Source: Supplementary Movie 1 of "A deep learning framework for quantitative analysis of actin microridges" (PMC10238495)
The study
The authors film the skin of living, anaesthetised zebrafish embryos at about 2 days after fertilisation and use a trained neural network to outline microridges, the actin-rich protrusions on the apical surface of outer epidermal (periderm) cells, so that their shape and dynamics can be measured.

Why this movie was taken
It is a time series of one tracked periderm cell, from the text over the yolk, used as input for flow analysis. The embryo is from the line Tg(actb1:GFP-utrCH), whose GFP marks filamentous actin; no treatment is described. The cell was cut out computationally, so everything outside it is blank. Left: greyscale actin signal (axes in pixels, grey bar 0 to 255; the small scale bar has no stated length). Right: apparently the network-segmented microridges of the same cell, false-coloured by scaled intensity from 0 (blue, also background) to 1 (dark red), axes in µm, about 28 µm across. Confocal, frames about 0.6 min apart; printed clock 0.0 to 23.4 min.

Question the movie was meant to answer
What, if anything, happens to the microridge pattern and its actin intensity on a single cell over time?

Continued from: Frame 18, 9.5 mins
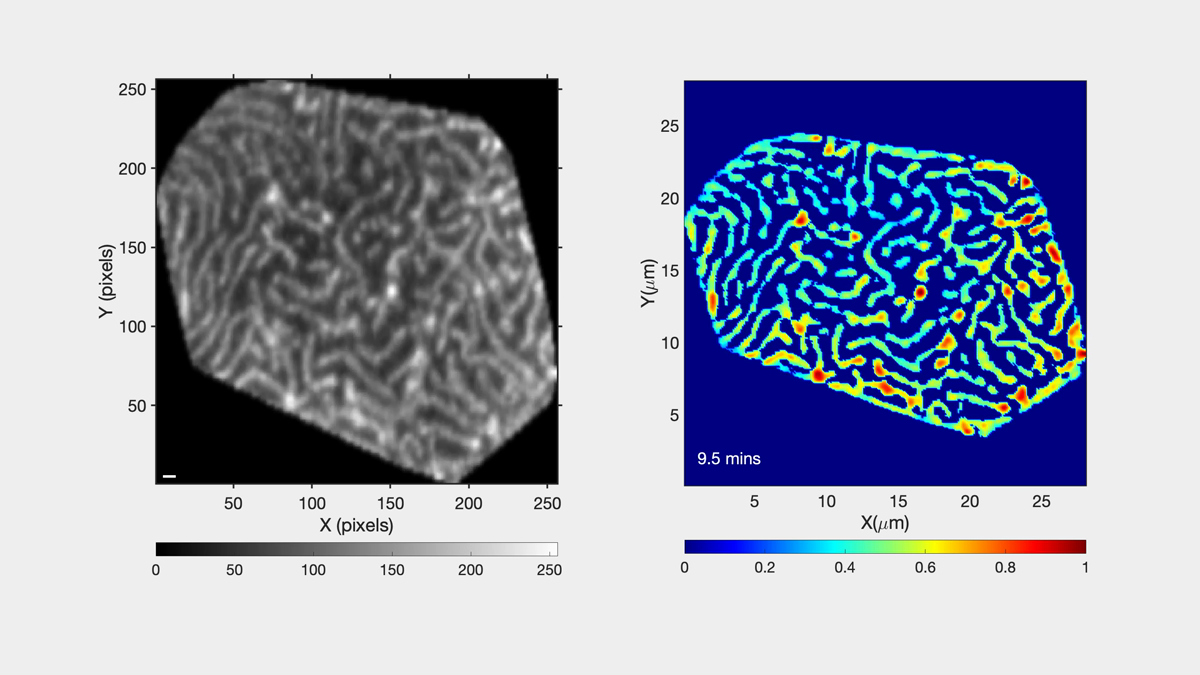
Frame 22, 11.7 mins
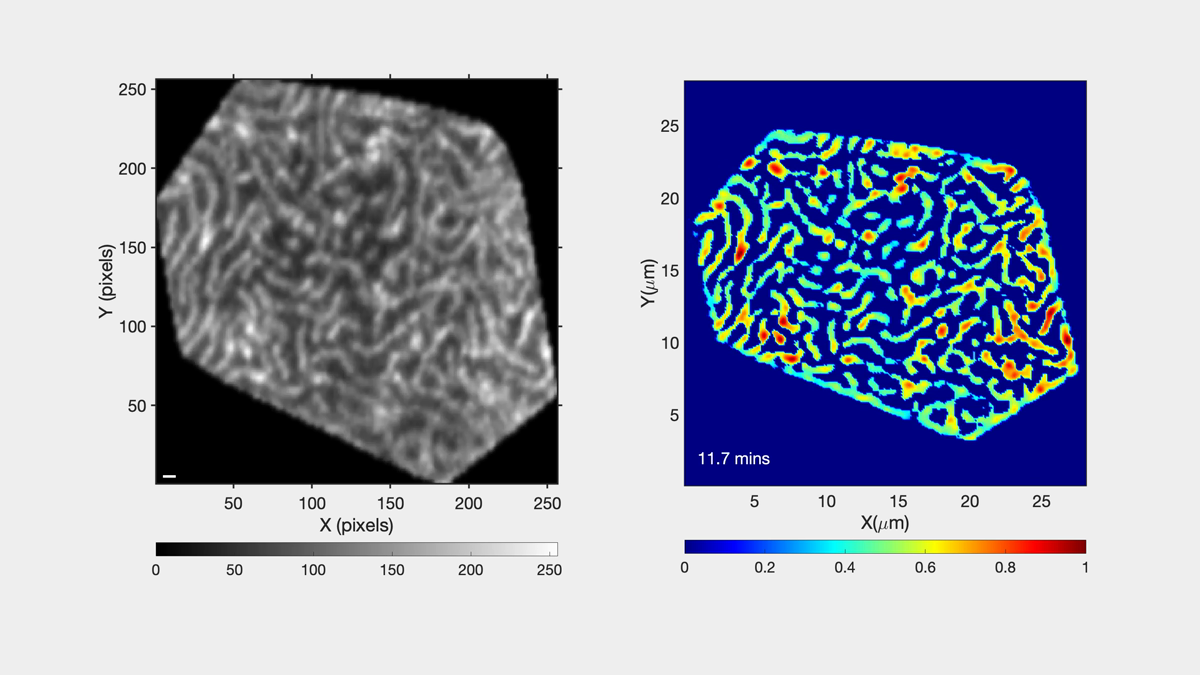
The cell lets its central F-actin focus run its course while the S-shaped ridge beside it persists. The focus stays in place from 9.5 to 10.6 min and dims at 11.1 min. Because central ridges stay well resolved as it dims, local disassembly or dispersal of actin is more likely than blur. The hooked ridge leading to it also loses its clear connection by 10.6 min, leaving the spot nearly isolated, so the ridge probably broke or thinned there. The S-shaped ridge is unbroken and nearly unchanged from 10.6 to 11.1 min, so short pieces and a stable long fold coexist in the centre.

Other small dots and short pieces lie around the focus at 10.6 and 11.1 min, resembling actin pegs, though low actin could hide links between pieces. A focus on the right-hand border is prominent at 11.1 min.

The image labelled 11.7 min again does not follow. Its ridges match those at 5.6 min about as well as successive frames do, and match 11.1 min poorly, so the two misfits come from the same other part of the recording. The accumulations it shows in the upper middle, lower left and on the parallel flank are therefore not new gains. The apparent loss of the S-shaped ridge and the right-border focus is not a loss either.

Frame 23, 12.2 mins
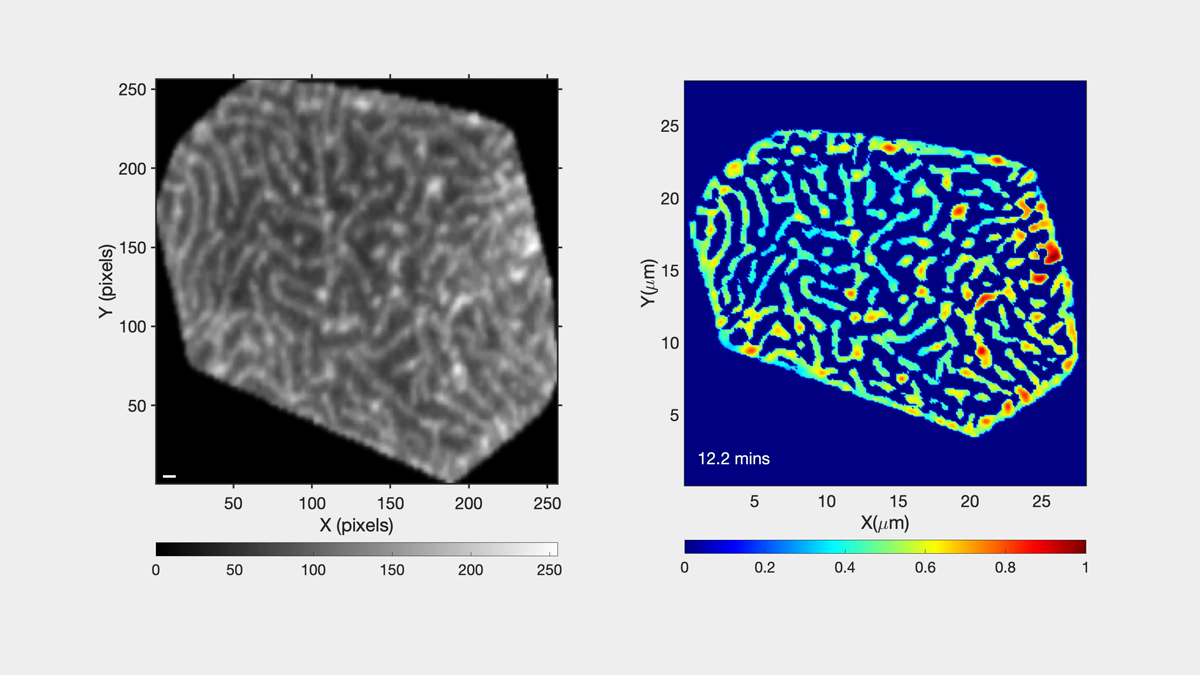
The cell continues from its 11.1 min pattern, with its central S-shaped ridge still in place and its richest F-actin along the upper part of the right-hand border. That border focus was already present at 11.1 min, so this is a maintained accumulation, not a new shift. The 11.7 min image is out of sequence, and its bright spots on the parallel flank, in the upper middle and at the lower left were not cleared in this half minute. The flank ridges look crisp and evenly spaced, as at 11.1 min.

In the centre, a long, nearly straight ridge runs down from the upper region and touches the bend of the S-shaped ridge, whose two halves look like shorter ridges angling away from it. The former focus at the end of the hooked ridge is weaker still, consistent with slow dispersal of its actin, while a small focus has appeared nearer the straight ridge's lower end. Short pieces may have aligned to form the straight ridge, but better focus could have revealed existing links. Isolated dots beside it still resemble pegs, so the surrounding centre remains only partly consolidated. A compact spot to the right of the upper middle may be newly gathered actin, but one frame cannot establish that.

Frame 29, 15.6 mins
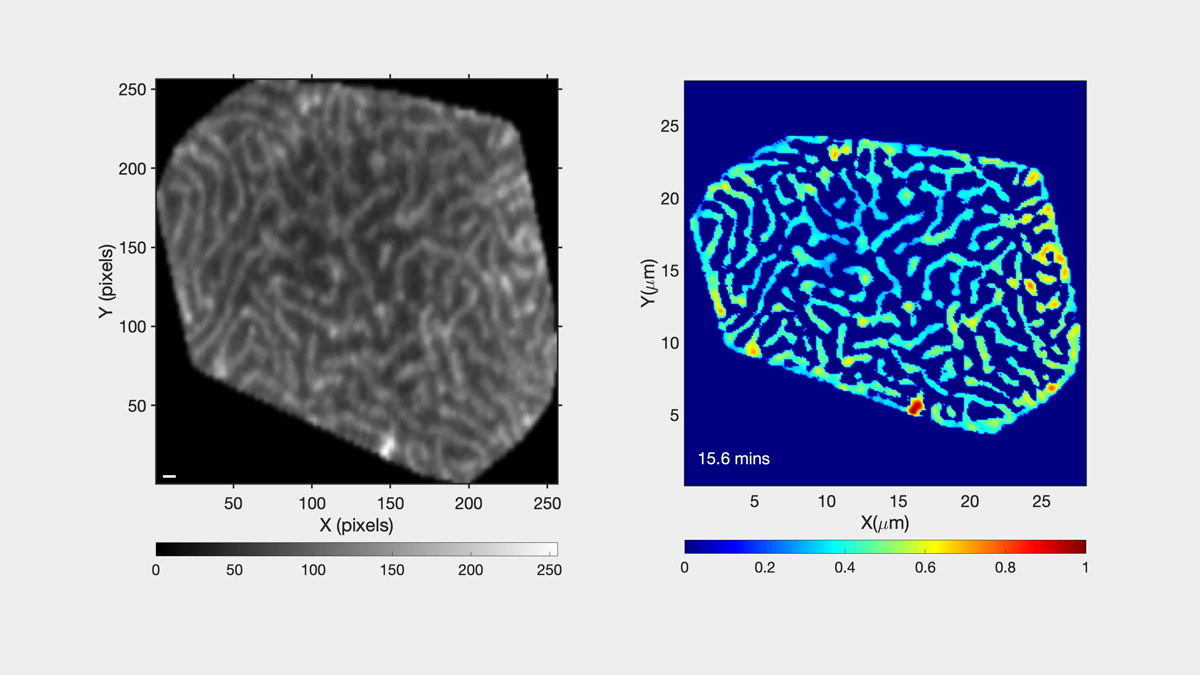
The cell's richest F-actin spreads down the right-hand border, then gives way to one intense focus at the lower border. From 12.8 to 15.0 min the brightest signal passes from the upper part of that border toward the lower right, increasingly along whole, resolved ridges rather than in compact spots. Successive ridges probably gain and lose actin, perhaps through assembly or cortical contraction; nothing shows one mass moving. By 15.6 min this enrichment is less prominent. The lower-border focus is already visible at 15.0 min and intensifies strongly by 15.6 min; it may lie in junctional cortex. Each image is scaled to its brightest point, so this focus could make other ridges look dimmer, and net actin loss is not shown.

In the centre, the S-shaped ridge that formed by 8.9 min is still there. It appears as a sharply kinked ridge, clear in every frame to 15.6 min, so even this loose region can hold one fold for more than six minutes while dots and short pieces change around it. The straight ridge seen beside it at 12.2 min does not persist as such. A compact focus flares next to the kink at 14.5 min and fades by 15.0 min. Fewer isolated dots now stand out; pegs may have joined ridges, but no individual merger is traceable. The parallel flank ridges persist.

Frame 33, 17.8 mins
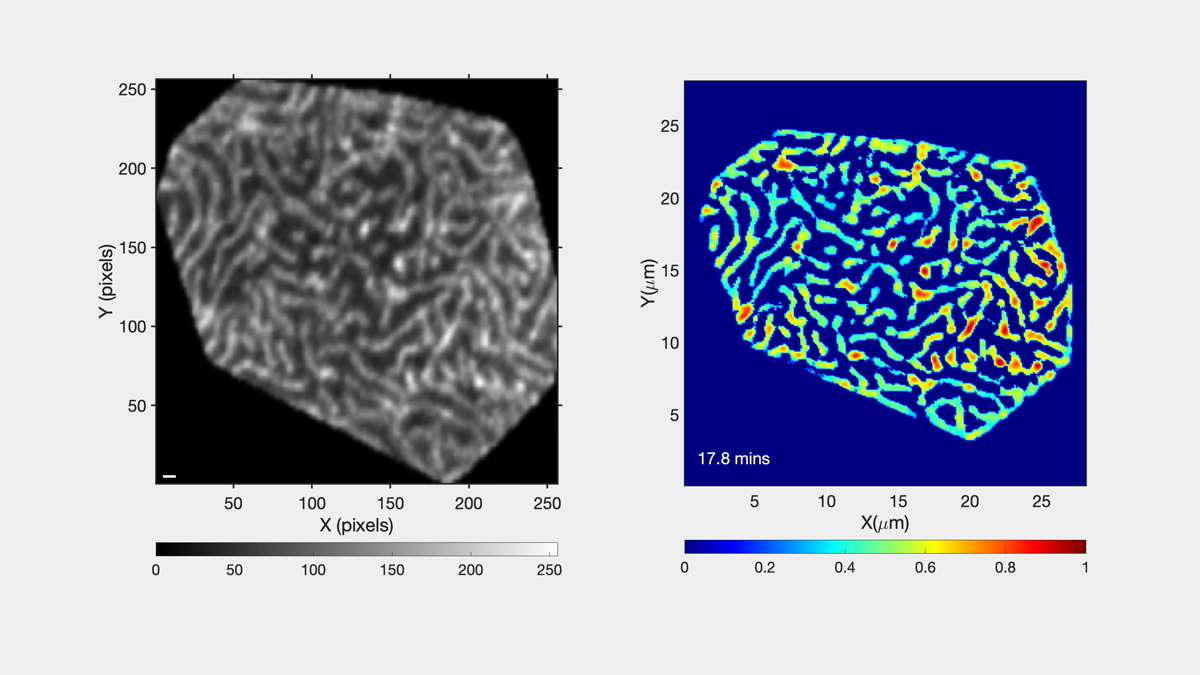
The cell links its long-lived central ridge into a three-armed junction and loads it with F-actin. The kinked, S-shaped ridge stays continuous at 16.1 and 16.7 min. A compact focus sits beside its bend at 16.1 min, is not distinct at 16.7 min and is bright again at 17.2 min, now joined to a ridge from the opposite side. The same place also flared at 14.5 min, so this looks like a site where actin repeatedly gathers, through assembly or contraction, and where a side ridge comes to attach. Better focus could contribute to the visible link.

The lower-border focus stays in place from 15.0 to 17.2 min, so it is more than a brief flash. Its position at the cell edge leaves open whether it belongs to ridges or to junctional cortex.

The image labelled 17.8 min, with its bright dots and short pieces in the centre and no lower-border focus, cannot be the next half minute. Its ridges match 11.7 min as well as successive frames do and match 17.2 min hardly at all, so it belongs with the 5.6 and 11.7 min images. The junction did not break into pegs there, and the lower-border focus did not vanish. The flank ridges are parallel in all of them.

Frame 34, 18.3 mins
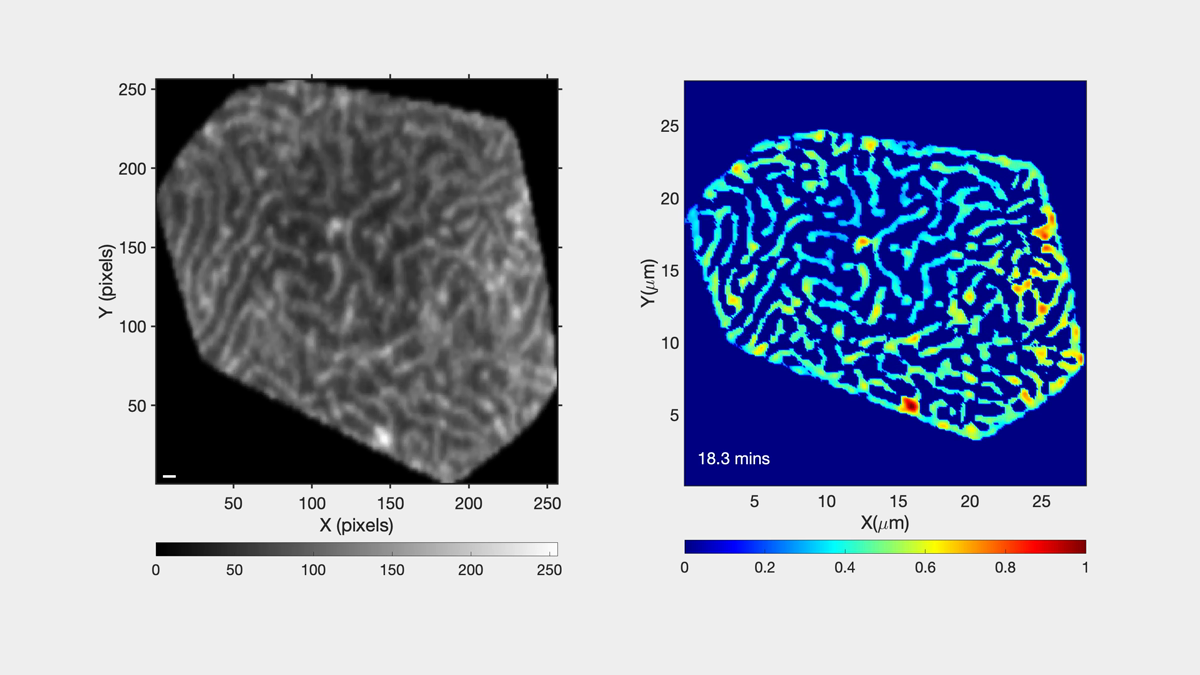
The cell carries on from 17.2 min with its central network largely intact. The sinuous ridge curving down through the middle is the long-lived S-shaped ridge, with a hooked ridge on one side and a sharply bent one on the other. The compact focus beside its bend is the same one that was bright at 17.2 min, so actin has stayed at this junction rather than newly appearing. Its side arm is less distinct than before, which could be thinning of that ridge or slightly softer focus.

The broken look at 17.8 min came from an image out of sequence, so neither severing nor rapid rejoining of central ridges is needed to explain the return of long folds. The same holds for the lower-border F-actin focus: it is bright in the frames before and after, in nearly the same place, so it most likely persisted throughout.

Most other ridges look dim, as expected when each image is scaled to an intense focus, so net actin loss is not shown. The right-hand border stays relatively enriched. The parallel flank ridges keep their order.

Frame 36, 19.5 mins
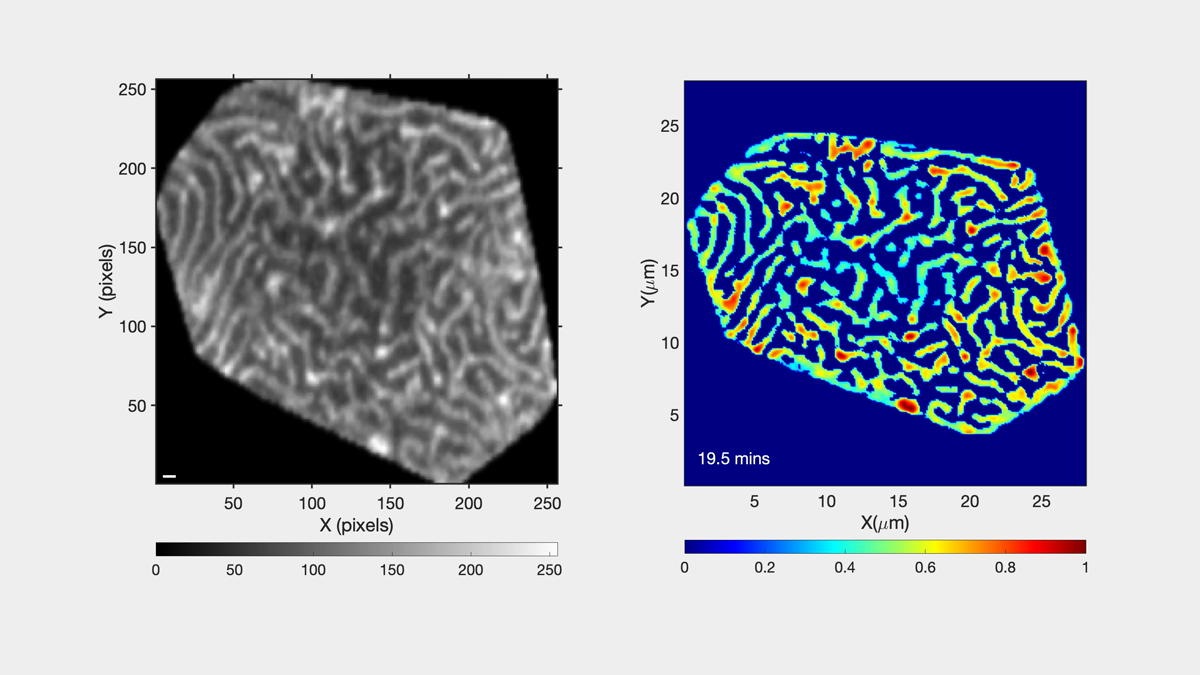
The cell begins to rewire its central junction. At 18.9 min the F-actin focus, in place since 17.2 min, links a ridge on each side; by 19.5 min the arm toward the upper right is still attached, but the opposite one is fainter and less continuous. Meanwhile the lower half of the S-shaped ridge, which had run unbroken through the bend, fades near the focus at 18.9 min and looks detached from it by 19.5 min. The upper half therefore now leads into the focus rather than down the old path. This resembles an exchange of partners at a junction, through local breakage and merging, though low actin could hide a surviving link. The hooked ridge below keeps its shape.

Beside the right-hand border, one focus also stays in place from 18.9 to 19.5 min, whereas a spot in the lower half lasts a single frame.

Ridges brighten across the cell by 19.5 min although the lower-border focus is still intense. Rescaling to that focus cannot alone account for this, and ridges, including the ordered flank set, sharpen together, so better focus remains likelier than cell-wide assembly. Denser patches at the upper border may be real cortical accumulation, but have lasted only one frame at this strength.

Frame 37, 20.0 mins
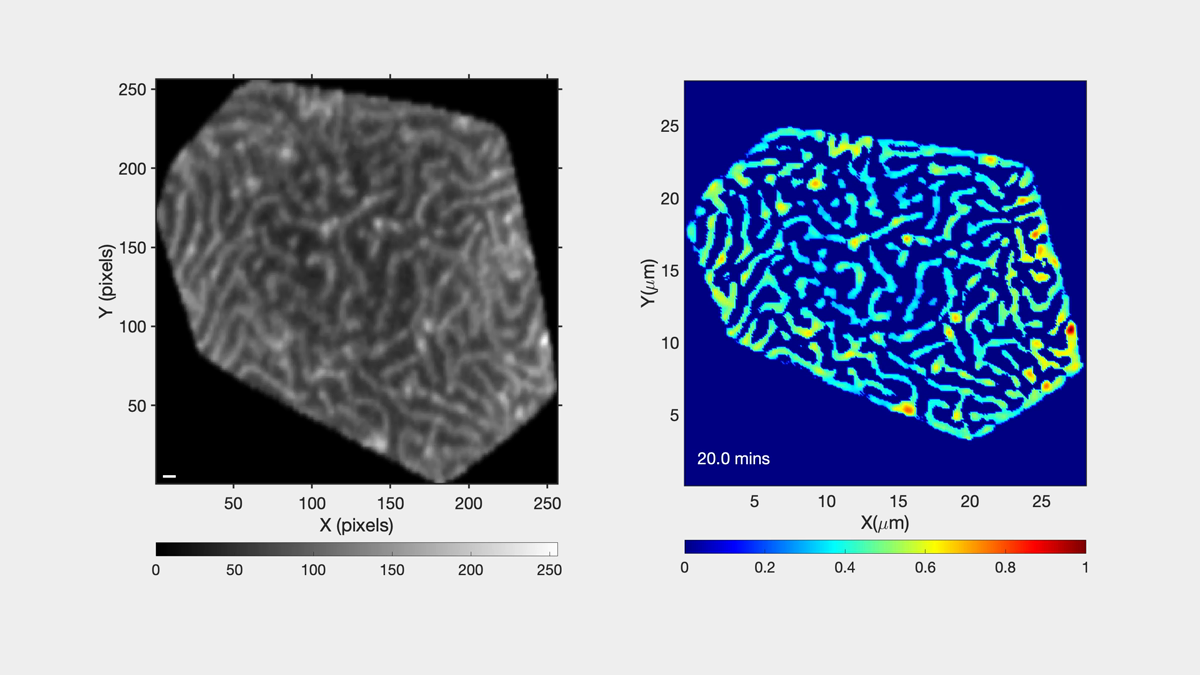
The cell completes a continuous ridge through its central F-actin focus, so that node now outlasts changes in its arms. The focus has stayed in place since 17.2 min, and the arm that looked faint and broken at 19.5 min again joins it to a curving ridge on the far side. A dip in its actin or in focus could have hidden an intact link. The upper half of the former S-shaped ridge now runs through the focus into this side ridge, while the lower half remains as a separate piece below. After about ten minutes as one fold, the S has probably exchanged partners, which fits the breaking and merging described in other zebrafish skin (PMC4309568). The hooked ridge below also stands out again, and a second focus appears on the other side, possibly new assembly.

At the lower-right border, a spot already present at 19.5 min becomes the brightest in the cell, while the lower-border focus and the upper-border patch weaken. Because most ridges dim together, rescaling or depth could account for much of this, so net actin loss is not shown. Ridges near the lower border resolve into longer, curved lengths as the upper left grows hazy, so a tilt in focus explains them better than fusion. The flank ridges stay ordered.

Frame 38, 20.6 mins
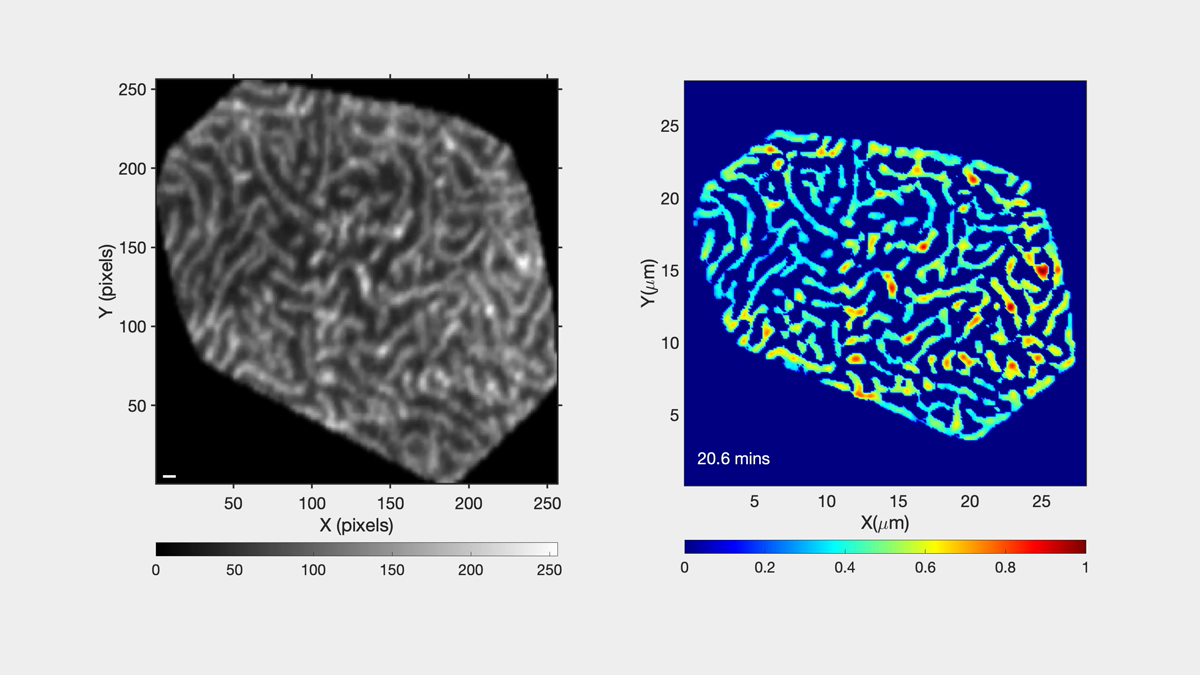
The cell does not lose its central network here, because the image labelled 20.6 min does not follow 20.0 min. Its ridges match 17.8 min as well as successive frames do and match 20.0 min poorly, so it continues the stray series seen at 5.6, 11.7 and 17.8 min. The short, bright rods and dots in the middle belong to that other period, and no severing of the ridge through the long-lived focus is shown.

Read as one series, these images are informative. The centre is made of short rods and dots around a dark pocket, with a long arc curving round one side. The pocket and arc recur from 11.7 to 17.8 to 20.6 min on the clock, so a fragmented centre is a lasting state of this cell rather than a flash of poor focus. Rods there differ in brightness between 17.8 and 20.6 min, as expected if individual actin-dense pieces gain and lose filaments or are compacted by contraction.

The flank ridges stay parallel and evenly spaced, though more sharply bent. The lower-right border focus of 20.0 min has no counterpart, which again reflects the change of period. The ridges are sharper here than at 20.0 min, which partly reflects focus, so net assembly is not shown.

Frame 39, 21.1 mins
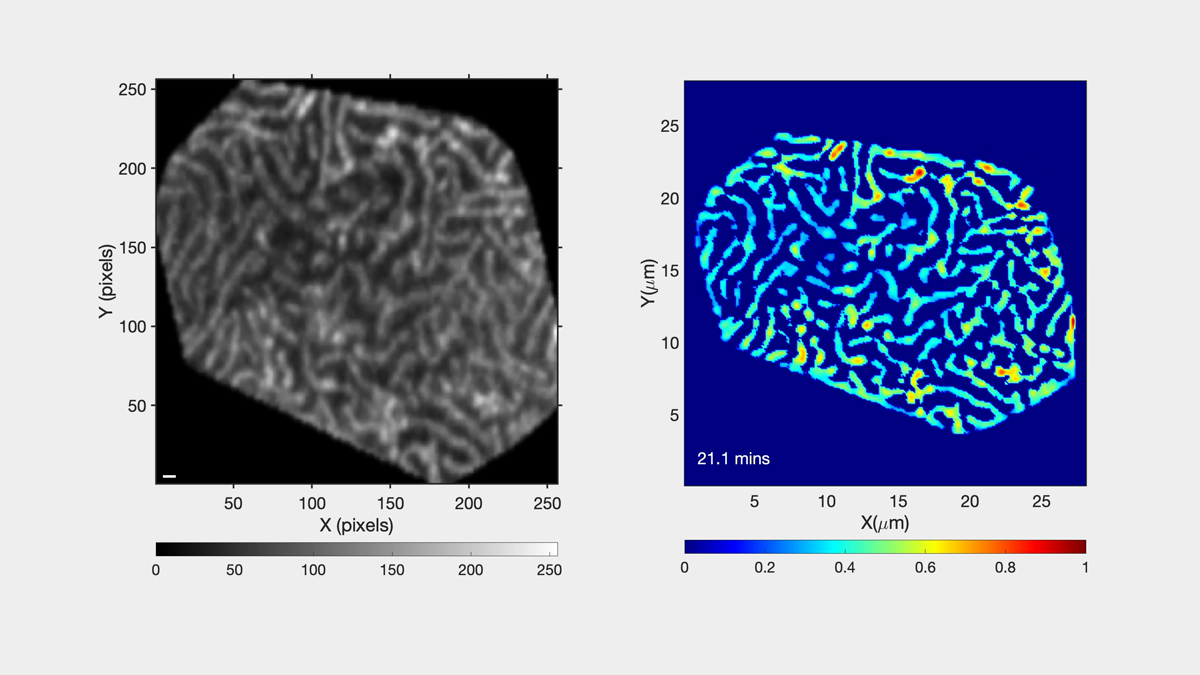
The cell loses its bright central F-actin rods within about half a minute, but not every ridge that carried them. The most intense rod is now a dim arm of an inverted-V-shaped ridge in nearly the same place, so actin may have disassembled or spread along a surviving fold. The centre is also softer, however, so a change in depth could contribute. This step does follow directly from 20.6 min, since the ridges around it match. The middle stays in short pieces, as in the related 11.7 and 17.8 min images, and the dark pocket above the centre and the arc curving round it persist.

F-actin foci now stand out below and along the upper border, while the strong right-border and interior foci are gone. Toward the lower right, several small spots and loops give way to one diffuse patch, through local accumulation or blurred detail. Long ridges sharpen near the upper and right borders and at the lower tip, so focus explains them better than growth. The flank ridges remain ordered, and the general dimming does not establish actin loss, because each image is scaled to its own brightest point.

